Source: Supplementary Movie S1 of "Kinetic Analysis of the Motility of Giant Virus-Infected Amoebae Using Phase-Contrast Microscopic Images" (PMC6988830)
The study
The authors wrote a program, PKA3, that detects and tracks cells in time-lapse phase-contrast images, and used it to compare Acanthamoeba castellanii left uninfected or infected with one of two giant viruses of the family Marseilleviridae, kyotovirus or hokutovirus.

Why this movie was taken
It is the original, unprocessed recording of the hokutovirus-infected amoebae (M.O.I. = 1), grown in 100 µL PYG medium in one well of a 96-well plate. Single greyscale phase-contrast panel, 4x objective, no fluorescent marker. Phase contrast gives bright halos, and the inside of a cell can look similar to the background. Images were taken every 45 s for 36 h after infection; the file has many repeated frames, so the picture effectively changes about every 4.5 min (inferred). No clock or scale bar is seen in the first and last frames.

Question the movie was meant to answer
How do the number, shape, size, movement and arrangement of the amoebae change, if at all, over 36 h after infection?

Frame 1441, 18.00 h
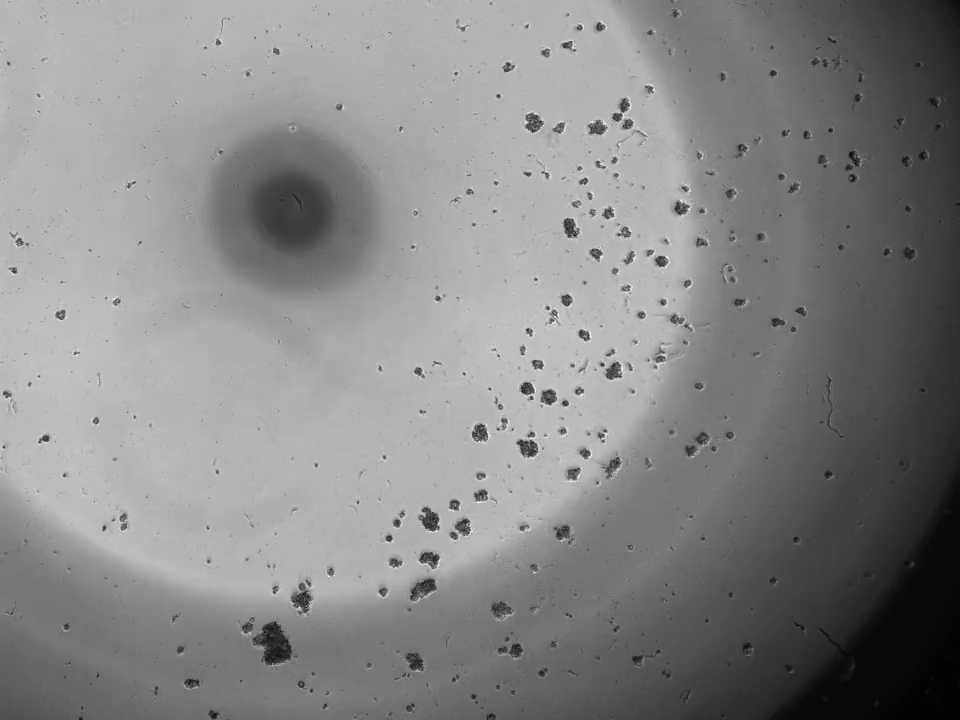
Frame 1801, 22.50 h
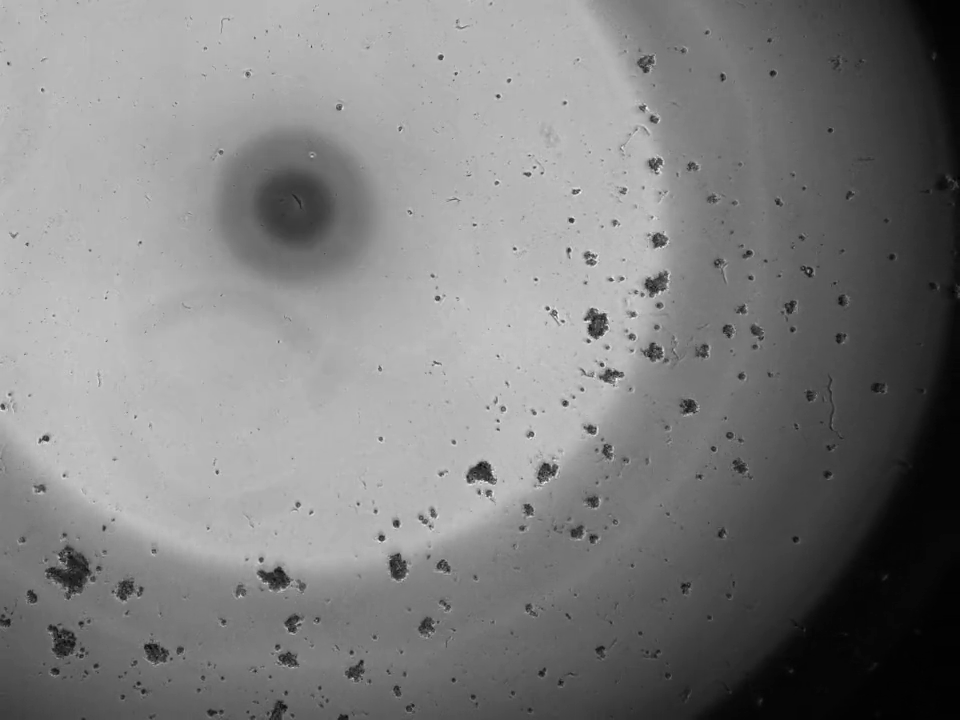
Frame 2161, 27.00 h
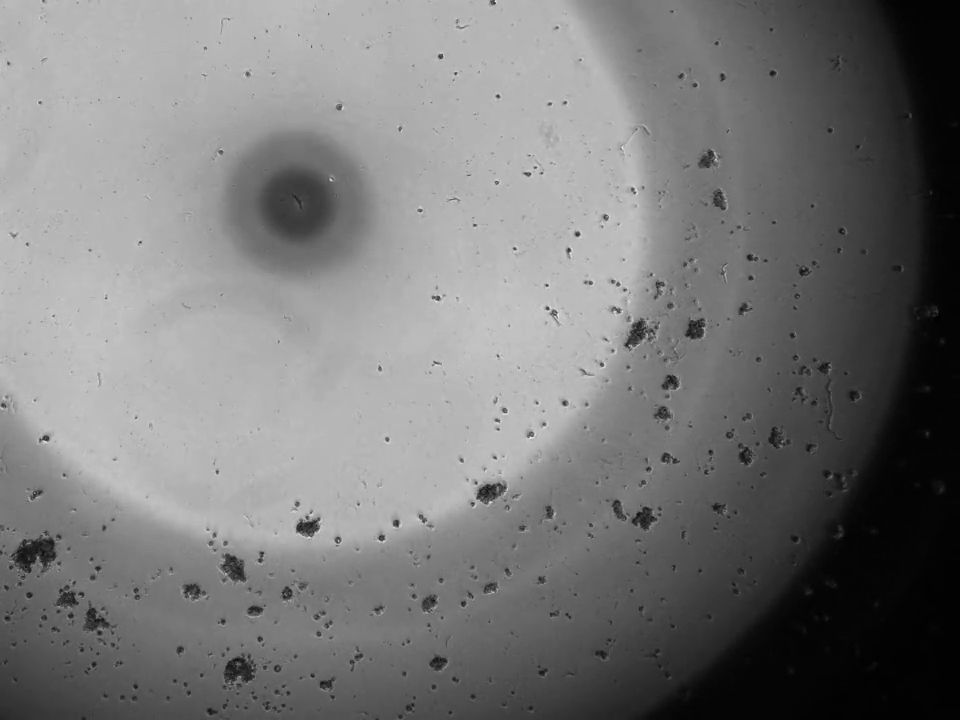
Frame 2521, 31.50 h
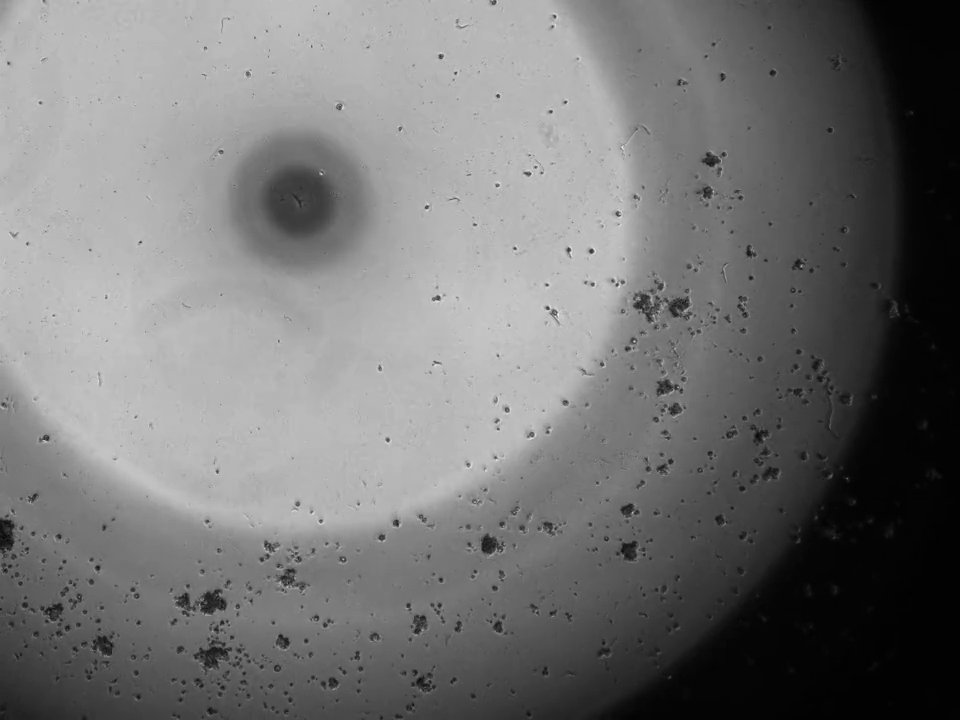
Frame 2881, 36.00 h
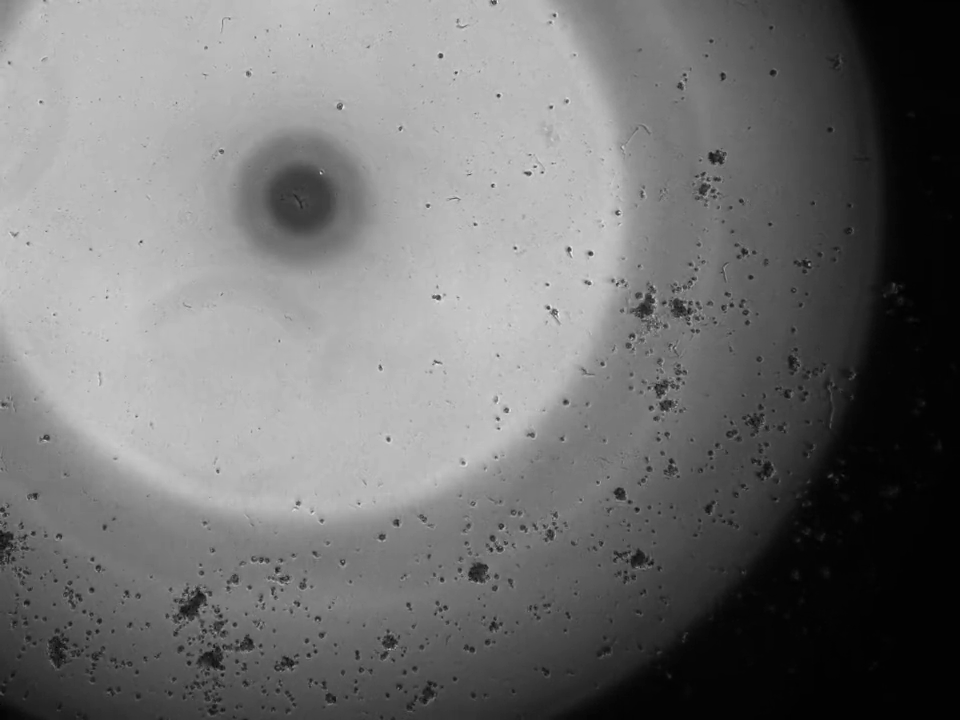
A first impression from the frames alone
Moving clumps leave trails and halos of immobile round cells, so aggregation partly reverses and may seed infection. Seen: from about 27.5 h compact clumps in the lower arc loosen, and many small round objects are scattered around and behind them by 31.5-36 h. They stay where they were dropped, while other clumps still fuse. Inference: cell-to-cell adhesion is lost cell by cell, perhaps as hosts die, lyse or encyst. A clump that drags infected cells and drops them along its path could carry virus farther than immobile rounded hosts could. That spreading role is a hypothesis, because nothing here shows that the dropped cells are infected.

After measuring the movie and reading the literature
Infected amoeba clumps loosen into still round cells
Late in infection, clumps of virus-infected amoebae loosen and still, round bodies build up around them, about a quarter of them on ground a clump had just covered and left; the paper already reports the break-up into round cells.

One test came out against strong trails. If clumps lay down bodies as they go, ground just left should hold more bodies than ground about to be entered. It did so only slightly in five of six comparisons, and in the right arc at 28-33 h the order reversed, 2.16 against 3.08 per 1000 px. The large excess of bodies on vacated ground compared with all other ground therefore mainly reflects crowding around clumps.

The loosening itself is real. Small round bodies rise from 27 to 136 in the lower arc and 31 to 130 in the right arc between 17.5 and 35 h, while the cleared centre stays at about 25. Lower-arc clump area falls from 5001 to 2705 px over 21-35 h; right-arc area does not fall, though a dark-edge object contaminates it. The stage is steady. Only 17 of 293 final bodies were in place at 17.5 h, so they were not simply there already. The rise starts near 21-24 h, earlier than the reader's 27.5 h.

Of 226 datable bodies, 58 appeared with a clump and were uncovered when it left (chance about 1.5%), 63 appeared within 10 px (chance about 14%), and 105 appeared farther away. At final separation from a moving clump, 31 of 37 lay behind it, which is partly true by construction. Strips show several convincing single releases and one body that was probably a neighbour crossed by a clump. So shedding is likely, trails are a minority mode, and many bodies may be solitary cells that rounded nearby.

What is seen is appearance next to clumps and stillness. The cause is untested: nothing here shows infection, death, lysis or a cyst wall. Spread of virus by dropped cells cannot be tested, because there is no marker and no fresh host.

All of this is one well. S4 is a crop of it; the kyotovirus and uninfected movies show no large bunches or trails in sampled frames.

The source paper already says of this movie that bunches 'dissolved at 36 h.p.i., and instead, small and rounded amoebae were observed', and Figs 3D and 5B show the late fall in size. The nearest later paper, PMC7966940, reports collapsed bunches and dispersed rounding cells at 48 h and notes that bunches move; tupanvirus bunches disaggregate at 32 h. What remains is a small kinetic detail, so I score it low.

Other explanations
1) Bodies already there: refuted for most, 17 of 293 in place at 17.5 h; but one of 6 strips shows an earlier neighbour cell crossed by a clump. 2) Stage drift, focus or lighting: unlikely (under 5%); scratch steady, centre flat. 3) Crowding: solitary cells round up near clumps, or creep in, rather than being shed. For: 105 of 226 far arrivals, and the past-versus-future test fails late. Against: 26% uncovered by a departing clump v 1.5% by chance. Probably explains 30-45% of bodies (inference). 4) Debris or empty ghosts: median area steady at cell-like size, but membranes and content are not resolved; about 15%. 5) Encysting cells: cyst wall not resolvable at 4x; about 15%, untested. 6) Fluid flow carrying clumps: neighbouring clumps converge from opposite sides while single cells stay put, against uniform flow; about 10%. 7) Viral spreading by dropped infected cells: no infection marker, no fresh host, no later infection seen; about 10%, untestable here.

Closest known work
Nearest: PMC7966940 (opened, passages): same virus, same MOI; at 48 h bunches 'had all collapsed and rounding cells had dispersed'; notes 'prominent movement of bunches', perhaps by non-rounded cells that capture healthy cells. Left as new: only when and where single bodies appear relative to moving clumps. PMC6988830 (source, opened): same movie, dissolution into small rounded amoebae reported; no trails. PMC6336878 (opened, passages): tupanvirus bunches shrink from 24 h, disaggregate by 32 h; late bunches do not re-form; bunches bind uninfected cells and are proposed to aid spread. Other virus, MOI 10, no trails in passages read. PMC6543897 (opened, passages): first hokutovirus bunches; no dispersal in passages read. PMC8552732 (opened, passages): hokutovirus aggregation before rounding is cited, but not analysed. PMC7488506, PMC7479147, PMC12077783: search results only, other systems, not opened.

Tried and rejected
Strict backward tracking (2.5 px gate) broke many tracks; replaced by an empty-ground test. Whole-history clump coverage too broad (70% of lower ground). The wake-versus-elsewhere ratio is demoted, because the fairer past-versus-future ground test was weak and reversed in the right arc at 28-33 h. The behind-the-clump count (31 of 37) is kept only as description because it is partly built in. S4 rejected as a replicate (same well). Overlay particle counts used only roughly. Right-arc clump area not used as support (merged edge object).

